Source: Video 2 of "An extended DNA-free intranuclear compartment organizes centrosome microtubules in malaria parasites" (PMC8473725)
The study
The authors use live-cell, super-resolution, expansion and electron microscopy to examine microtubules and the centriolar plaque (the parasite's centrosome) in Plasmodium falciparum growing in human red blood cells. In this stage, called schizogony, nuclei divide repeatedly without the cell itself dividing in between.

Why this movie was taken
It is one of two live examples of the basic description of schizogony. NF54 parasites carry PfCentrin1-GFP on an episome (green, marks the centriolar plaque; expression level varies between cells) and are labelled with the live dye SPY555-Tubulin (magenta, microtubules). No drug treatment is described, and DNA dye was left out because it can inhibit mitosis. For these movies the authors selected cells with a single tubulin signal. Images are deconvolved confocal maximum intensity projections of a 6 µm stack (0.5 µm steps), one every 5 min; the printed clock runs from 0 to 780 min. Left: fluorescence on black. Right: the same fluorescence over what appears to be a transmitted-light image (not described in the paper). Scale bar 1 µm.

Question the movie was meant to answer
How do the microtubule and centrin signals change over time, in number, shape, brightness and position relative to each other?

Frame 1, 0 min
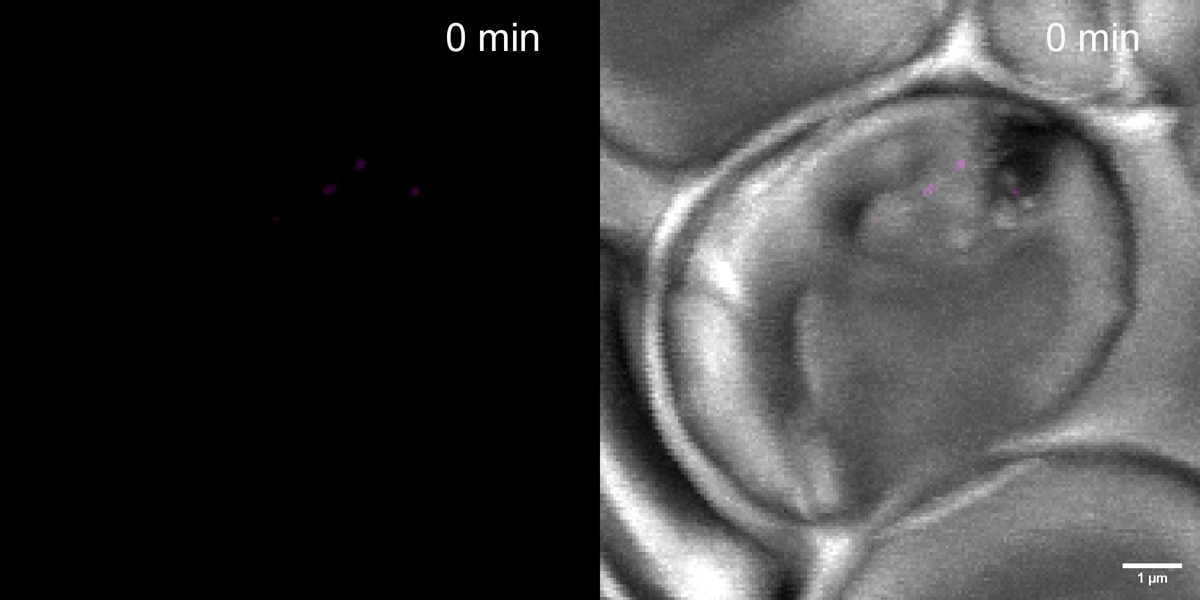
A malaria parasite is living inside a human red blood cell, walled off in its vacuole and feeding on haemoglobin; the dark patch near the host cell's edge is probably haemozoin, the crystallised haem waste in its food vacuole, which would place the parasite in that part of the cell. From other work, *P. falciparum* enters schizogony with one nucleus and then divides its nuclei repeatedly, and out of step, within a shared cytoplasm, forming daughter cells only at the end. Each mitosis is closed: the nuclear envelope stays intact, and the spindle grows inside from the centriolar plaque, a centriole-free centrosome set in that envelope, with centrin on its cytoplasmic side. SPY555-Tubulin and PfCentrin1-GFP let us ask when microtubules assemble, when centrin arrives, and how the two multiply and rearrange together.

At this moment the parasite shows no obvious spindle and no detectable centrin focus. Tubulin dye gives only a few very faint specks near the pigment, which could be short microtubules or weak background and cannot be counted as separate spindles. The parasite is probably a late trophozoite with an undivided nucleus, not yet in its first mitosis, although without DNA dye the nuclear number is an inference. Absent centrin signal could also reflect low episomal expression.

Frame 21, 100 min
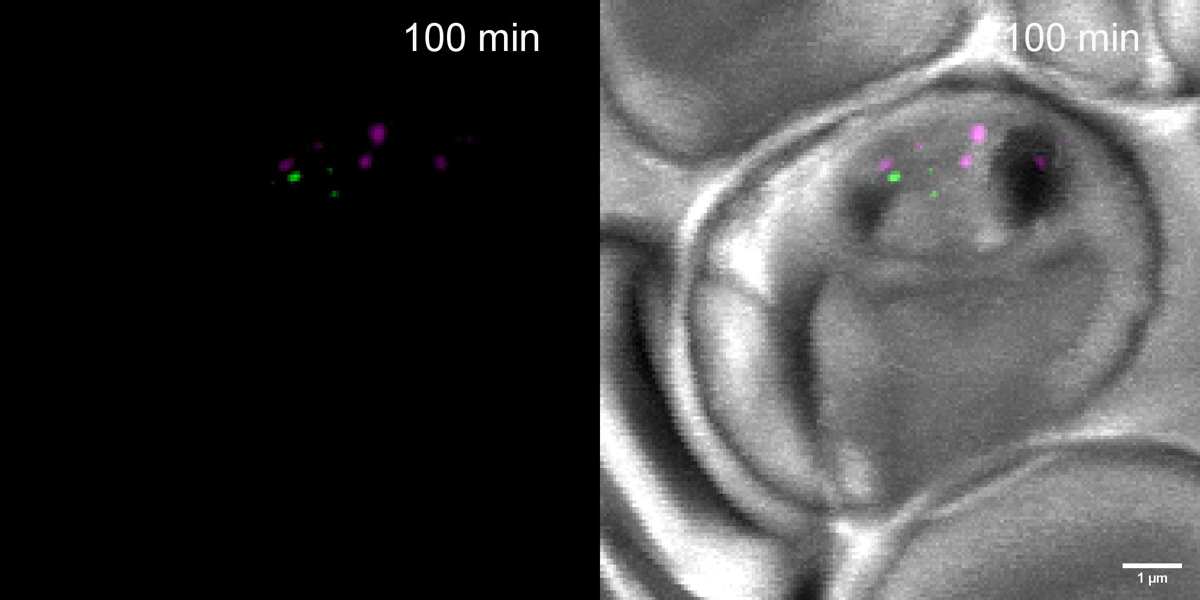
The parasite still has not built a lasting spindle or a stable centrin-marked centriolar plaque, so it is probably still before its first mitosis. Tubulin stays in weak, shifting specks beside the pigment. They line up into an arc almost 2 µm long at 85 min but are separate again 5 min later. The arc could be a few short, unstable microtubules fanning along the nucleus, as in the hemispindles known from other work, or chance alignment of near-background signal.

PfCentrin1-GFP is no more settled. A bright focus now lies close to a tubulin speck, as one did at 35 min, but that earlier focus was gone by 50 min. Centrin may be starting to gather at the plaque, though low episomal expression and deconvolved noise could give the same flicker; only persistence would tell. The pigment mass changes outline while staying compact, which fits haemozoin crystals moving inside the food vacuole.

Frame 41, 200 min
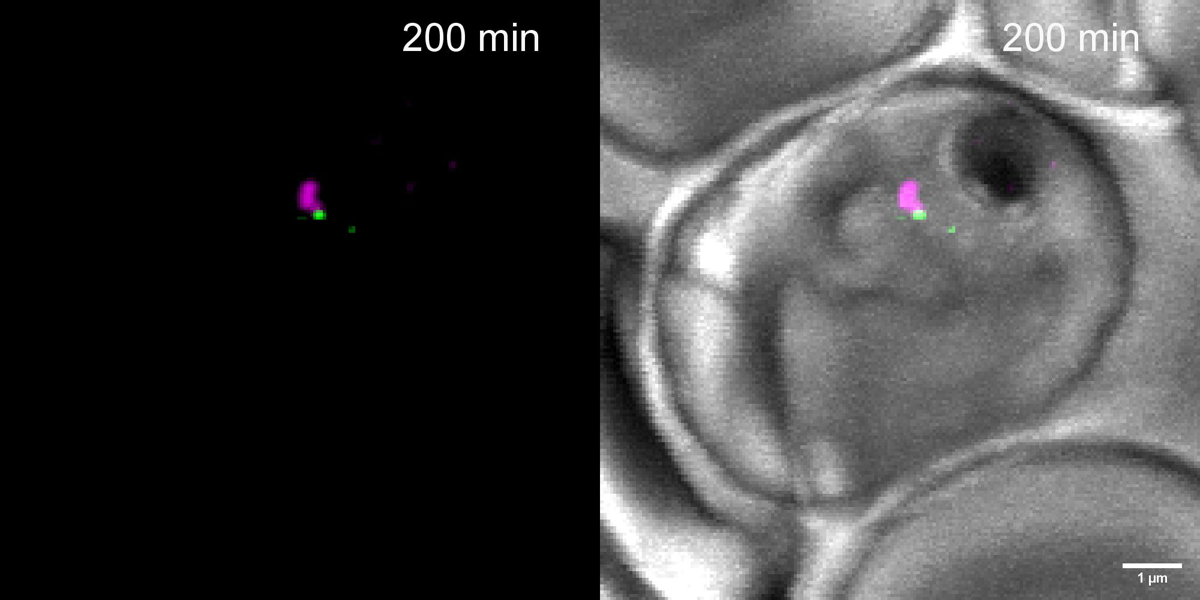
The parasite has now assembled one lasting microtubule array, the first firm sign that a centriolar plaque is nucleating microtubules. By 115 min the scattered tubulin specks have given way to one dominant bright focus. It persists but keeps remodelling: it stretches to about 1 µm at 135 min, is compact at 165 min and shows a bright body with a thin tail at 185 min. A bright base with changing extensions fits a hemispindle, microtubules fanning from one plaque and repeatedly growing and shrinking, though rotation in depth would also change its projected length. From 190 min it stays short, about 0.5 µm, perhaps as the fan begins to draw in. It moves about 1.2 µm between 185 and 200 min; roughly half is drift of the host cell, and the rest may be the nucleus moving or turning.

PfCentrin1-GFP arrives later. No focus touches the array from 115 to 185 min, but one overlaps or touches it at 190, 195 and 200 min. This is probably centrin gathering at a plaque that already nucleates microtubules, the order seen in fixed parasites, where the first hemispindle forms before centrin is visible (PMC10727503). Low expression could still hide earlier centrin.

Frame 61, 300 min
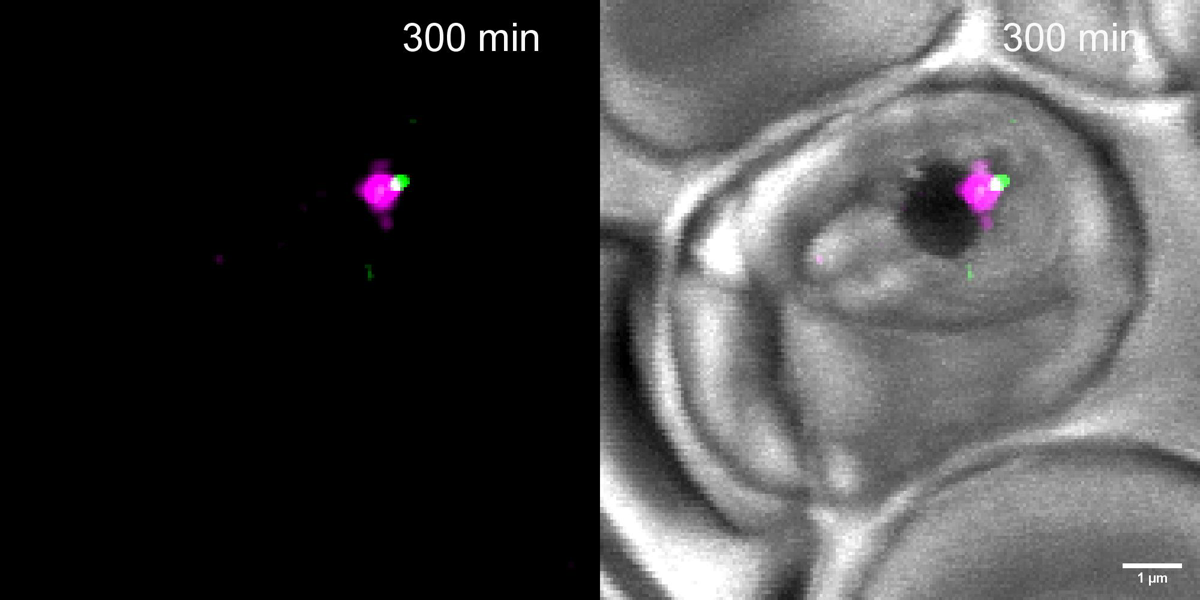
The parasite has probably gone from a loose microtubule fan to a compact early mitotic spindle. From 205 min the array is a bright, rounded body, growing from about 0.5 to 0.7 µm across by 290 min, as expected if tubulin polymer gathers into a short, dense spindle inside the intact nucleus. A spindle seen end-on would look similar. In other live imaging this rearrangement coincides with the start of DNA replication (PMC10470535), which cannot be seen here.

PfCentrin1-GFP now passes the persistence test: a focus touches or overlaps the microtubules in almost every frame, missing only at 205, 260 and 265 min. The plaque has probably also duplicated. Two foci flank the spindle on opposite sides at 235 min, and again at 275 and 280 min, 0.7 µm apart at 280 min, as expected of two poles. By 300 min one focus dominates, so low expression or tilt may be hiding the second.

By 300 min the spindle has short projections spanning about 1.2 µm, perhaps microtubules regrowing, but separation has not begun. The haemozoin moves inward by over 1 µm after 265 min, so the spindle's shifting position may partly reflect reorganisation of the whole parasite.

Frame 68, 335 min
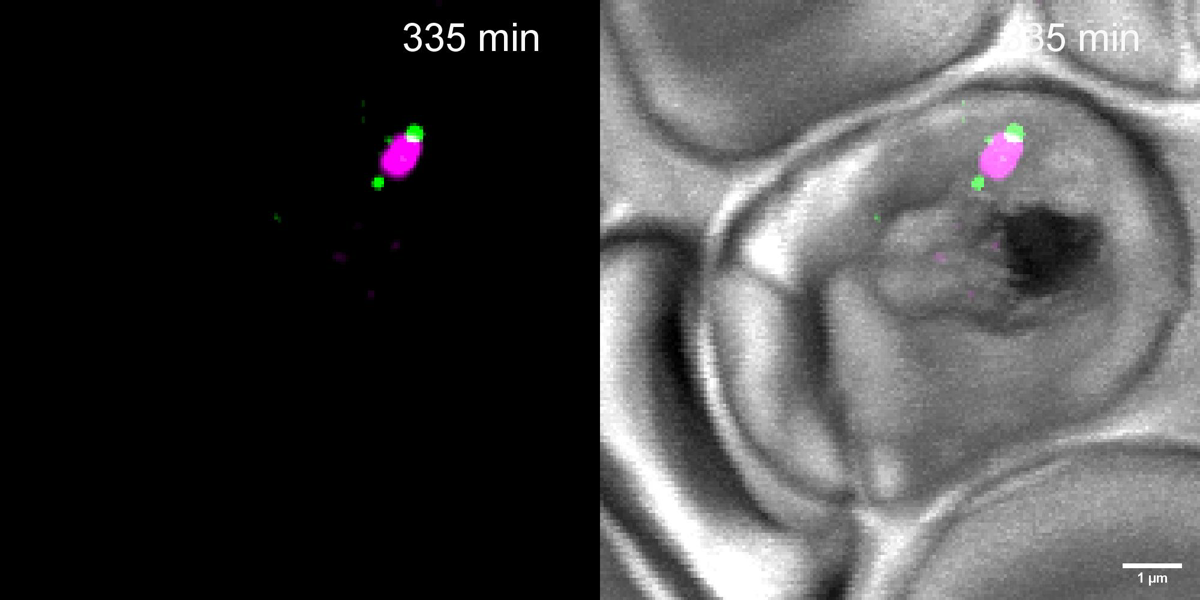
The parasite now has a convincing bipolar mitotic spindle, with centriolar plaques at opposite poles. Two PfCentrin1-GFP foci lie against the microtubules at 305 min, and foci cap both ends at 310, 320 and 335 min, with a strong and a weak one at 315 min. This repeated capping supports reading the flanking pairs at 235 and 280 min as already duplicated plaques.

The spindle probably also tumbles with its nucleus. At 325 min it looks round with one centrin focus at its centre, as expected when looking down the pole-to-pole axis. The single focus at 330 min may be partial tilt or a weak pole below detection.

The microtubules stay in one dense body, about 0.8 µm long at 335 min, with poles roughly 1 µm apart. Earlier spacings of 0.7–0.9 µm could be tilt, so elongation is not established and chromosome segregation cannot be judged without DNA dye. The haemozoin swings away from the spindle by 310 min, which fits continued rearrangement inside the parasite.

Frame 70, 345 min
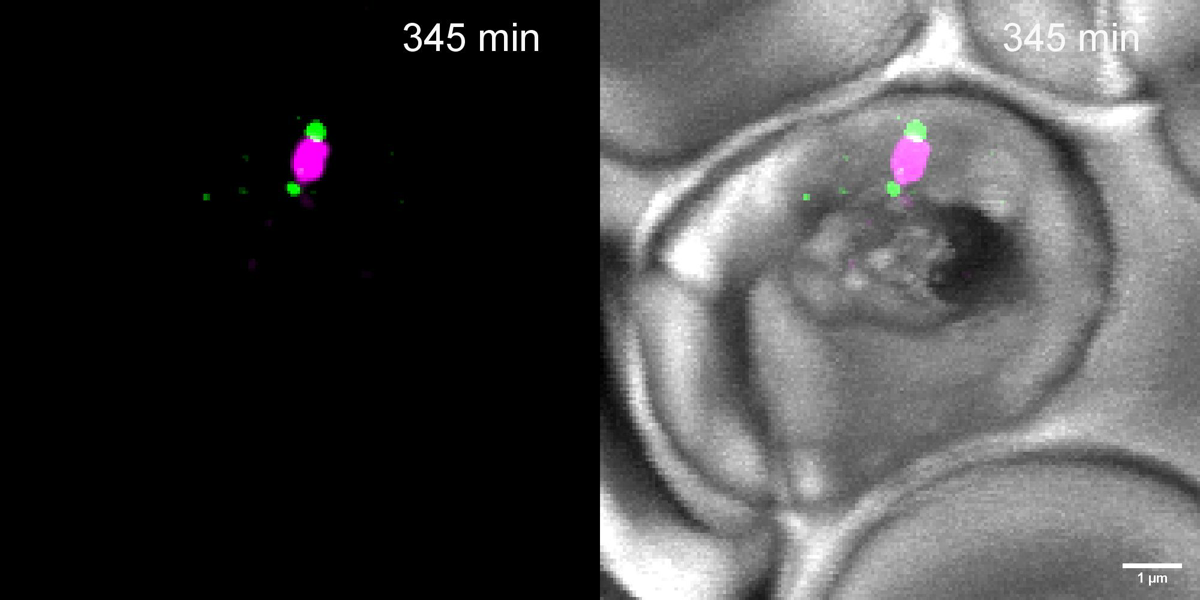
The parasite is holding a stable bipolar spindle. Both centriolar plaques stay marked by PfCentrin1-GFP at 335, 340 and 345 min, so the pair now passes the persistence test that earlier sightings failed. The poles stay about 1 µm apart and the microtubule body about 0.8 µm long, which suggests a waiting stage before anaphase, with polymer growth and loss roughly balanced. It need not be metaphase: in other live imaging, compact spindles form as DNA replication starts and keep maturing through it (PMC10470535). Chromosome alignment cannot be checked without DNA dye.

The centrin foci sit at or just beyond the microtubule ends, as expected if centrin lies on the cytoplasmic side of the plaque and the spindle inside the nucleus. One pole is consistently larger and brighter, perhaps because it holds more centrin, though depth could contribute.

The spindle axis turns by roughly 15°, probably with its nucleus. Most of its apparent travel is the whole host cell drifting. Beside the haemozoin, the changing granular texture suggests crystals still moving in the food vacuole.

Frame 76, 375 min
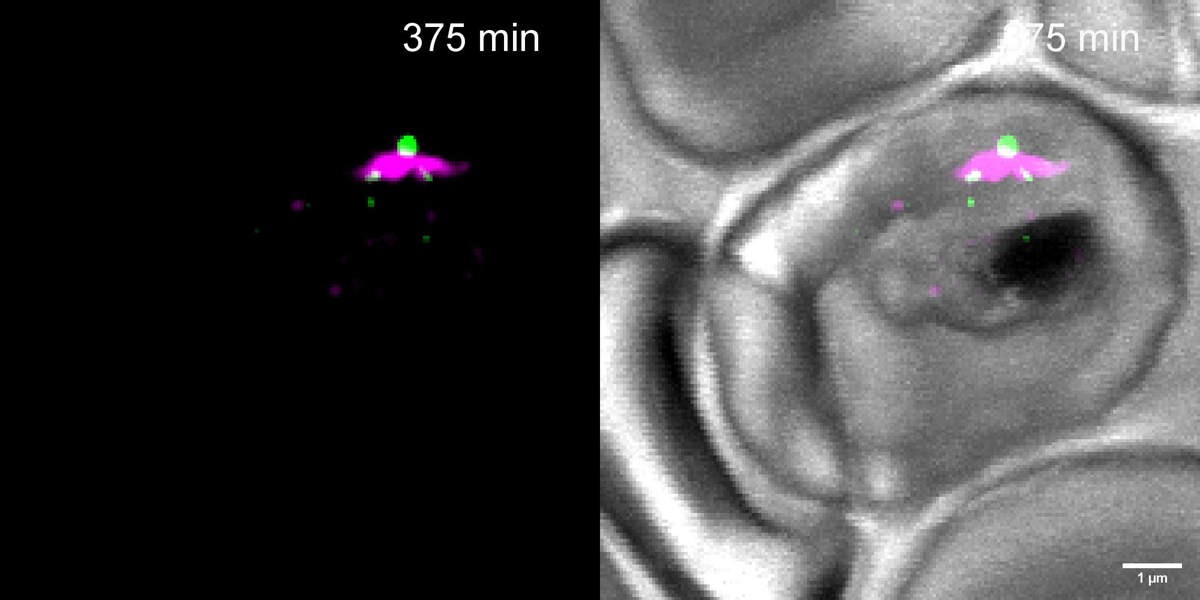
The parasite's spindle leaves its steady state, but its microtubules now lengthen across the line joining the plaques rather than along it, so this is a rearrangement and not yet pole separation. Through 355 min PfCentrin1-GFP foci still cap both ends of a short microtubule body; the weak second pole at 360 min coincides with a loss of focus. At 365 min the foci are still about 1 µm apart, but the microtubule body lies steeply across their axis. It then lengthens abruptly, reaching about 1.5 µm at 370 min and nearly 2 µm at 375 min, with thin tapering ends.

At 375 min the brightest centrin focus sits midway along one side, two weaker foci lie opposite, and neither tip is clearly capped. Microtubules from both plaques may be growing past each other and splaying along the nuclear envelope; a tilted spindle with poorly detected poles is another reading. Anaphase pushing would be expected to move the centrin foci apart, and it has not.

The polar brightness bias I noted earlier is not fixed: at 355 min the pole nearer the haemozoin is as bright or brighter, so fluctuation or depth may explain it.

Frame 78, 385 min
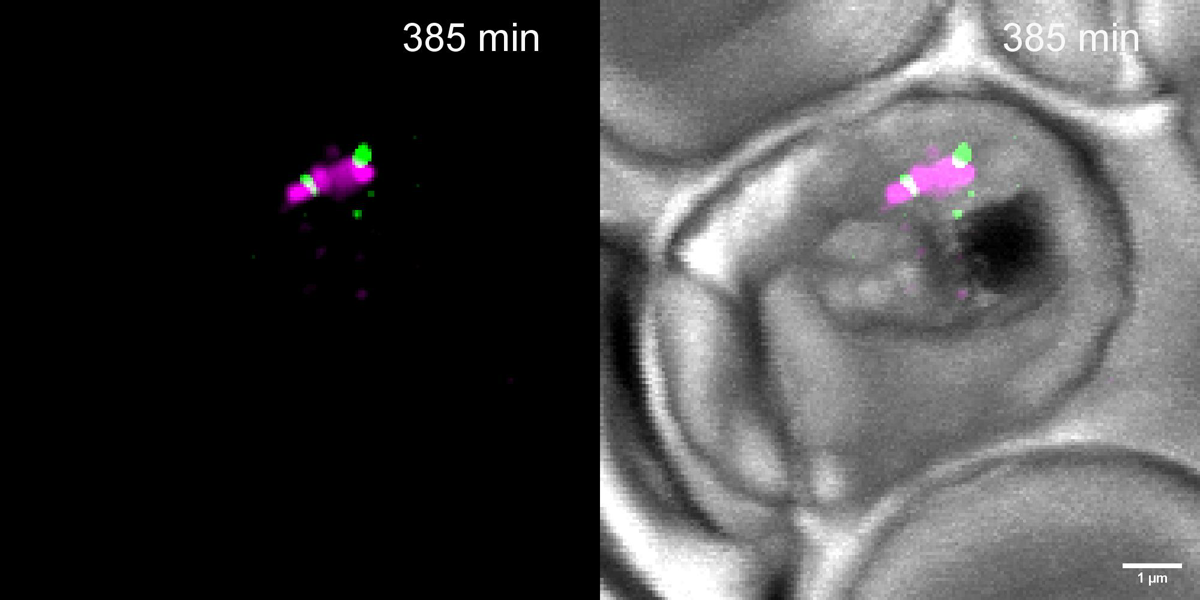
The parasite does not sustain the extension seen at 375 min. Its microtubules draw back from nearly 2 µm to a ragged body just over 1 µm long at 380 min, then span about 1.6 µm at 385 min. Such a reversal probably reflects rapid growth and shrinkage of the outer microtubules, or an array tilting in depth, rather than steady pole separation.

The two main PfCentrin1-GFP foci support this: they lie roughly 0.75 µm apart at 380 min and 1 µm apart at 385 min, no farther than during the steady-length stage. By 385 min the foci and the microtubules share nearly one axis again. What is new is the distribution of tubulin, somewhat brighter near both plaques with a dimmer stretch between. Polymer may be concentrating at each pole as the spindle reorganises into two half-arrays, but one frame cannot establish that. At the pole farther from the haemozoin, tubulin extends past the centrin focus, perhaps as microtubules curving along the nuclear envelope. The whole host cell drifts, which accounts for most of the spindle's displacement.

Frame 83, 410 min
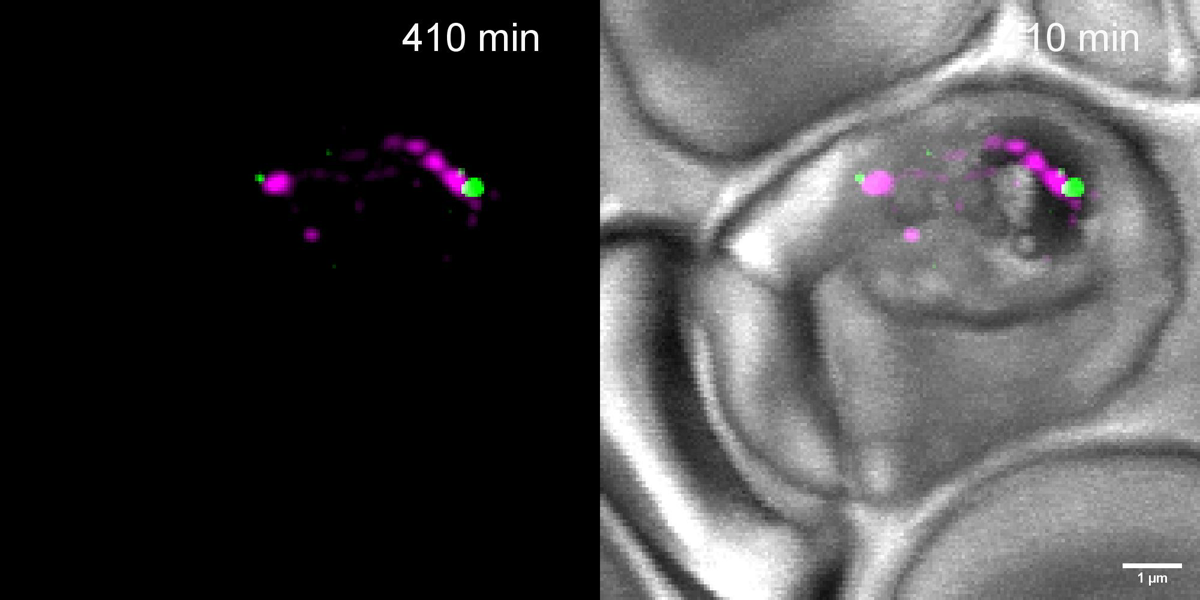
The parasite now carries out what looks like anaphase spindle elongation, leaving only a thin link between the two half-spindles. At 390 min the microtubules are mostly compact, with centrin foci about 0.7 µm apart. The foci then separate in steps: 1.1 µm at 395 min, 2.3 µm at 400 min, when a near-continuous bundle about 2.7 µm long joins them, and about 3.6 µm at 410 min. Tubulin thins sharply in the middle at 405 min, and a faint beaded strand still spans the gap at 410 min.

Unlike at 375 min, the centrin poles themselves separate and stay apart. A few antiparallel microtubules sliding past each other, probably motor-driven, could push them. In fixed parasites only one or two of about a dozen microtubules bridge the poles at this stage, averaging 2.9 µm long (PMC10727503), so a dim middle need not mean that the link has broken. Each plaque keeps its own microtubules: a compact cluster at one, a curved array about 1.5 µm long, perhaps following the nuclear envelope, at the one beside the haemozoin.

Centrin is very uneven, much stronger at the haemozoin-side pole. Chromosome segregation is likely but unseen without DNA dye.

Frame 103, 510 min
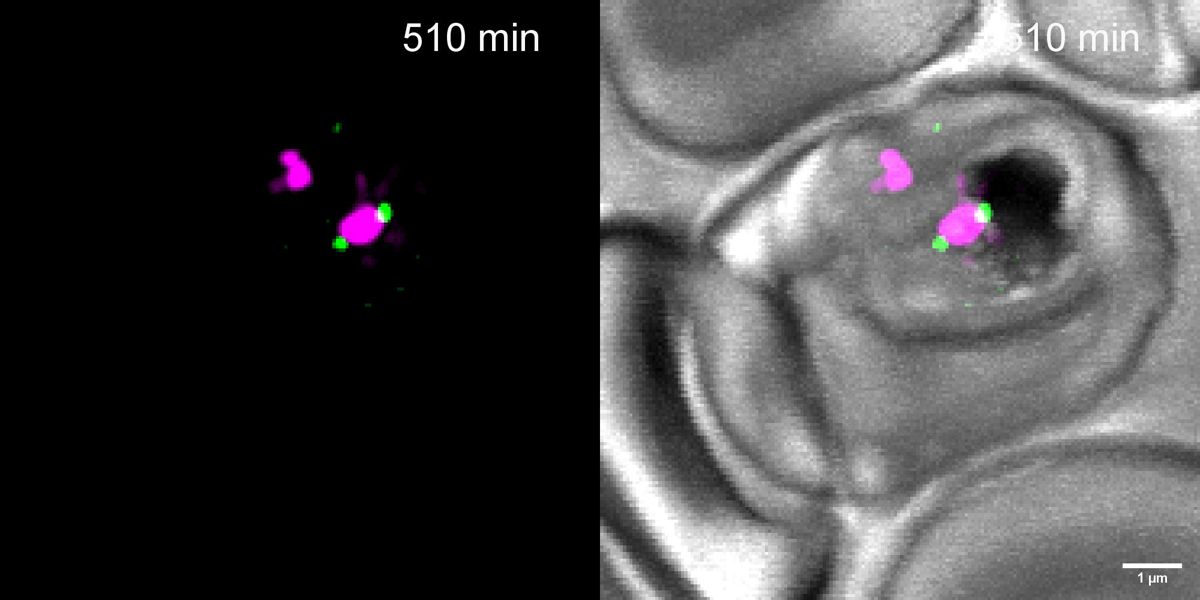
The parasite has finished separating its first spindle, and both daughter centriolar plaques are probably starting a new mitosis in the shared cytoplasm. The poles are still about 3.6 µm apart at 425 min, with faint strands between them. By 445 min the strands are gone and each plaque's array has shortened into a compact body, as expected if the outgoing microtubules depolymerise and polymer regathers near each plaque.

The array nearer the haemozoin seems to lead slightly. PfCentrin1-GFP foci flank it from 455 min, one much weaker at 475 min, and cap both ends at 495 and 510 min, 0.9 µm apart, matching the first short spindle. The other array gains flanking foci about 0.8 µm apart at 470, 480 and 495 min, though both drop out at 510 min, when its tubulin looks lobed. So both plaques have probably duplicated within about 15 min of each other, and the second array's weaker centrin makes even that lag uncertain.

The arrays come within about 1.5 µm of each other in projection, probably as daughter nuclei move or stack in depth, since their strands no longer connect. The haemozoin also becomes denser and more compact.

